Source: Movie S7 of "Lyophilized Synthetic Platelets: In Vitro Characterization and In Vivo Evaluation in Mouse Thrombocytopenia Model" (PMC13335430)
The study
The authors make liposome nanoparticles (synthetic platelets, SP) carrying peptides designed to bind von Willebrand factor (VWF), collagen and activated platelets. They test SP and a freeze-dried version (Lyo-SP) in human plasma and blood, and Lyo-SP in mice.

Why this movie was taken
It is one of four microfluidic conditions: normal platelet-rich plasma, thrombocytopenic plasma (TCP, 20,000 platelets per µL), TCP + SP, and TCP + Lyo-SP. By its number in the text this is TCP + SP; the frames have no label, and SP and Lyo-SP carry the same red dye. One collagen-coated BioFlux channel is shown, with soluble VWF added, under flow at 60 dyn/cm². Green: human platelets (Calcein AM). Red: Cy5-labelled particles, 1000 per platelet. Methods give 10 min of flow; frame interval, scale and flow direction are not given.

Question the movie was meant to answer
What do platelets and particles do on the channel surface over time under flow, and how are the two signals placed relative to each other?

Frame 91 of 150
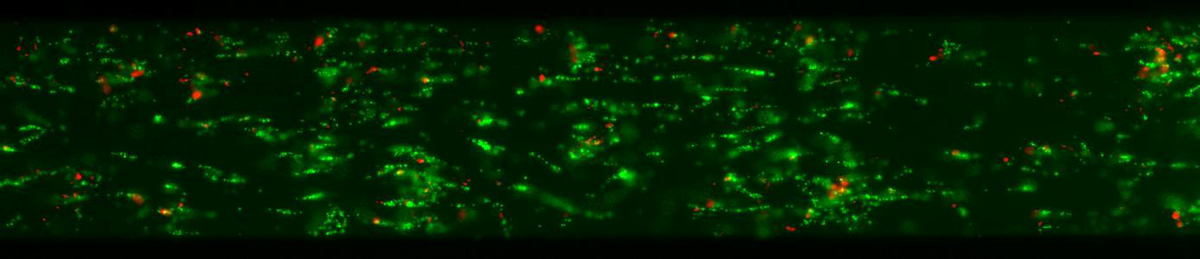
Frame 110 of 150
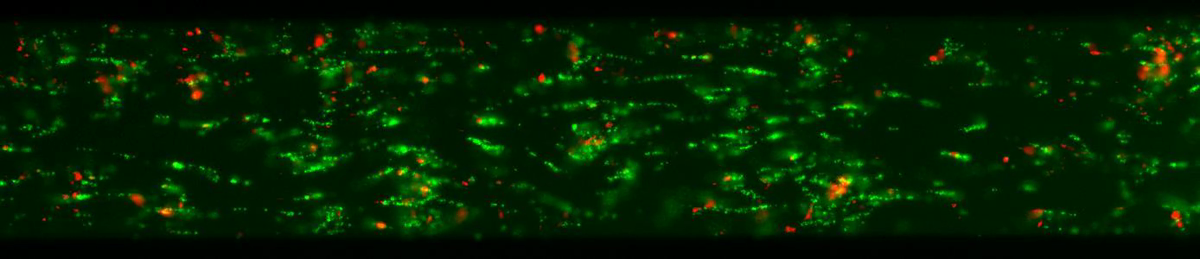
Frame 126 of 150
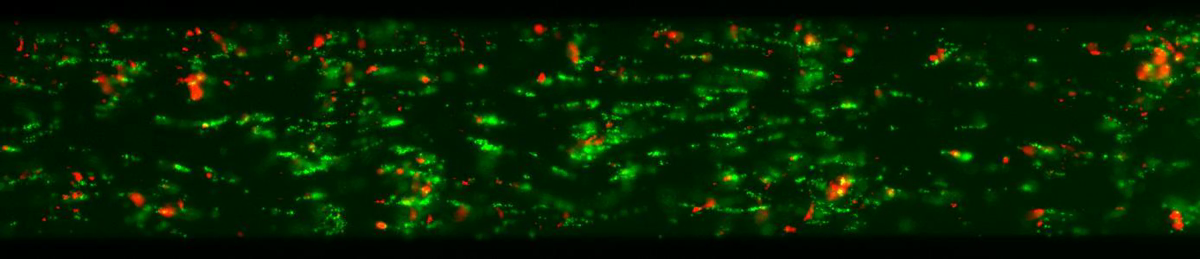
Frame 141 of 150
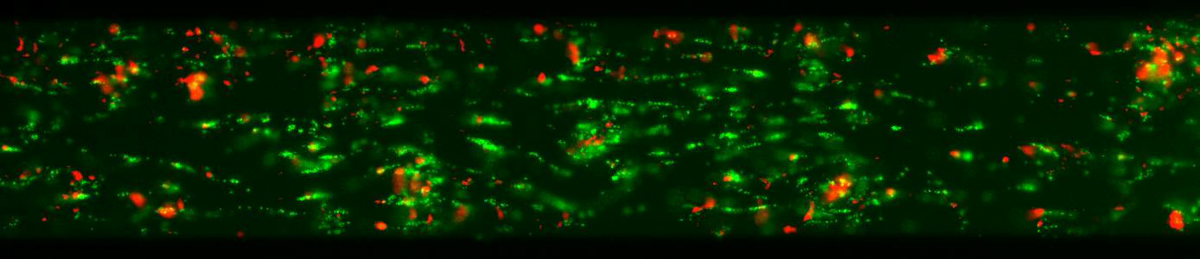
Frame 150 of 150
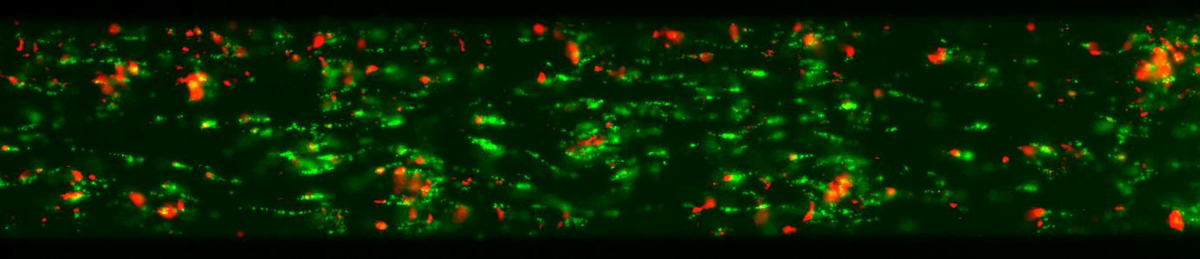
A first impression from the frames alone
Synthetic platelets arrive as preformed clumps, and the recognised arrivals all fall in the second half. Most Cy5 gain is gradual, but whole Cy5 bodies appear within about one frame step at about frames 90, 115, 127 and 138. In the close-up, the site is empty of the large body at frame 126, and the body is at full size by 128 and holds to 150. The frame 90 body is gone by 95, so some clumps detach. No comparable jump was noted in the first half. Inference: particles, perhaps with VWF or platelet fragments, may aggregate in the reservoir or shed from upstream deposits as the run proceeds. This would be a second delivery route and an embolisation question. Four events are too few to prove a trend.

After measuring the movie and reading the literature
Artificial platelets sometimes land as ready-made clumps
In two movies of low-platelet plasma carrying artificial platelets, a few percent of the particle signal arrives as large jumps within one frame, nearly all in the second half and mostly on or beside deposits already there, while arrivals on bare ground do not become more frequent in the main movie.

What cannot be shown comes first. This movie does not show the inflow, the outflow or the wall upstream, and nobody measured particle size in the plasma. Where the clumps form is untested. A check added at the end went against a rising supply in the main movie: after removing green bleed-through, red arrivals on bare ground number 19 before and 13 after the midpoint, what the free area predicts (p = 1.0).

What is seen is simpler. Artificial platelets are about 140 nm across, so a body many pixels wide that appears between two frames must hold many of them. The clearest appears at frame 127, absent one frame earlier and present to the end. Another lands at 90, creeps right and is gone by 95. The first reader counted four; I count 34 large jumps, at most 33 of them arrivals because one is a deposit shifting. Only 1 of 34 comes by frame 75. Ups outnumber matched downs 47 to 9, and late bodies pasted into early frames are found at least 43 times in 45. Three events have focus scores beyond 2 SD and are less secure.

The freeze-dried movie repeats this, with 19 jumps, none by frame 75. Plasma without particles gives none, which excludes bleed-through. Two buffer movies show few fresh red bodies; one has late red steps, balanced by losses. Whole blood has its steps early, against a general late rise.

Why late? In SP, 45 of 47 raw jumps lie beside red already there (15 expected by area), and their number is compatible with total deposition (p = 0.22). Growing deposits that catch more is the likeliest cause. Two results disagree: bare-ground arrivals rise in Lyo-SP (9 then 19, p = 0.0015), and large SP jumps before frame 75 are fewer than proportional (1 against 4.8, p = 0.03). I put rising supply at 20%.

Large jumps carry 7% of later Cy5 gain, and 1 of 30 sites lost its gain within ten frames, though regrowth may hide losses. This gives little support to embolisation in this field.

Figures 3, 4 and 5 show endpoints and platelet curves, not particle arrival. The nearest paper opened describes wall-rolling VWF-platelet aggregates; left as new is the landing of labelled synthetic-platelet clumps. Flowing fresh and aged mixtures through new channels would separate supply from capture.

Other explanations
1. Rising clump supply (reservoir or upstream shedding). For: Lyo-SP bare-ground rise; the largest bare-ground gains in SP are late (3,675 at 112; 2,075 at 144). Against: flat bare-ground rate in SP, early steps in M11, early off-site one-frame visits (SP frames 46 and 73 at threshold 20; Lyo-SP 51, 54, 69, 72 at threshold 12). About 20%.
2. Focus swing or wobble of existing bodies. For: blurred bodies, one proven shift, three events with focus scores beyond 2 SD. Against: ups outnumber downs 47 to 9, gains persist. Under 10% for 90 and 127, higher for on-deposit steps.
3. Detection or display limit hiding dim early clumps. For: red black-level floor. Against: injection of late-brightness bodies succeeds. About 10% for timing.
4. Green bleed-through. Slope about 0.1; explains faint early threshold-12 transients in SP and not the large steps.
5. Short hops within the field. One seen at frame 100; no donor matches 127 (largest loss -3,439). Whether the one-frame body at 89 (360,103) is the one landing at 90 (135,71) was not tested.

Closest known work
Nearest: PMC7488753 (opened, passages): soluble VWF and platelets under high shear form reversible aggregates that roll along the wall. Same: assembled bodies at the wall in shear with soluble VWF. Differs: whole blood, no synthetic particles. Left as new: one-frame landing of Cy5-labelled synthetic-platelet clumps, in two movies.
PMC12687593 (opened, passages): simulation of reversible VWF-platelet aggregates; cites VWF-colloid assembly (Chen 2013, not opened).
PMC13453939 (opened, passages): stretched VWF captures vesicle-size particles beside platelets; single spots are conglomerates. No clump landing in passages read.
PMC12934299 (opened, passages): three-ligand liposomes in T-TAS; 500 per platelet seemed to worsen perfusion (data not shown). No clump imaging in passages read.
PMC6473183 (opened, passages): liposomal platelet substitutes in static wells.
Search was openly licensed papers only, titles and abstracts.

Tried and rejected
Rising arrival on bare ground in SP: not found (19 early, 13 late). Uncorrected fresh steps at threshold 10 also showed no late trend in SP (11 of 22 before about frame 75, 15 matched losses). Growing step size in SP: rho 0.09, p = 0.08 at threshold 6; rho 0.54, p = 0.009 at threshold 10, where bleed-through mixes in; not relied on. Platelet-rich clumps: green change small (median dG/dR 0.11). Steps as the main source of Cy5: 7% SP, 2.5% Lyo-SP. Frequent detachment: 1 of 30 SP and 1 of 14 Lyo-SP sites kept under 30% of the gain after 10 frames, but later growth can refill a site, so losses may be undercounted. Tall bodies at 102 and 127 as rolling cylinders: two cases, not pursued.

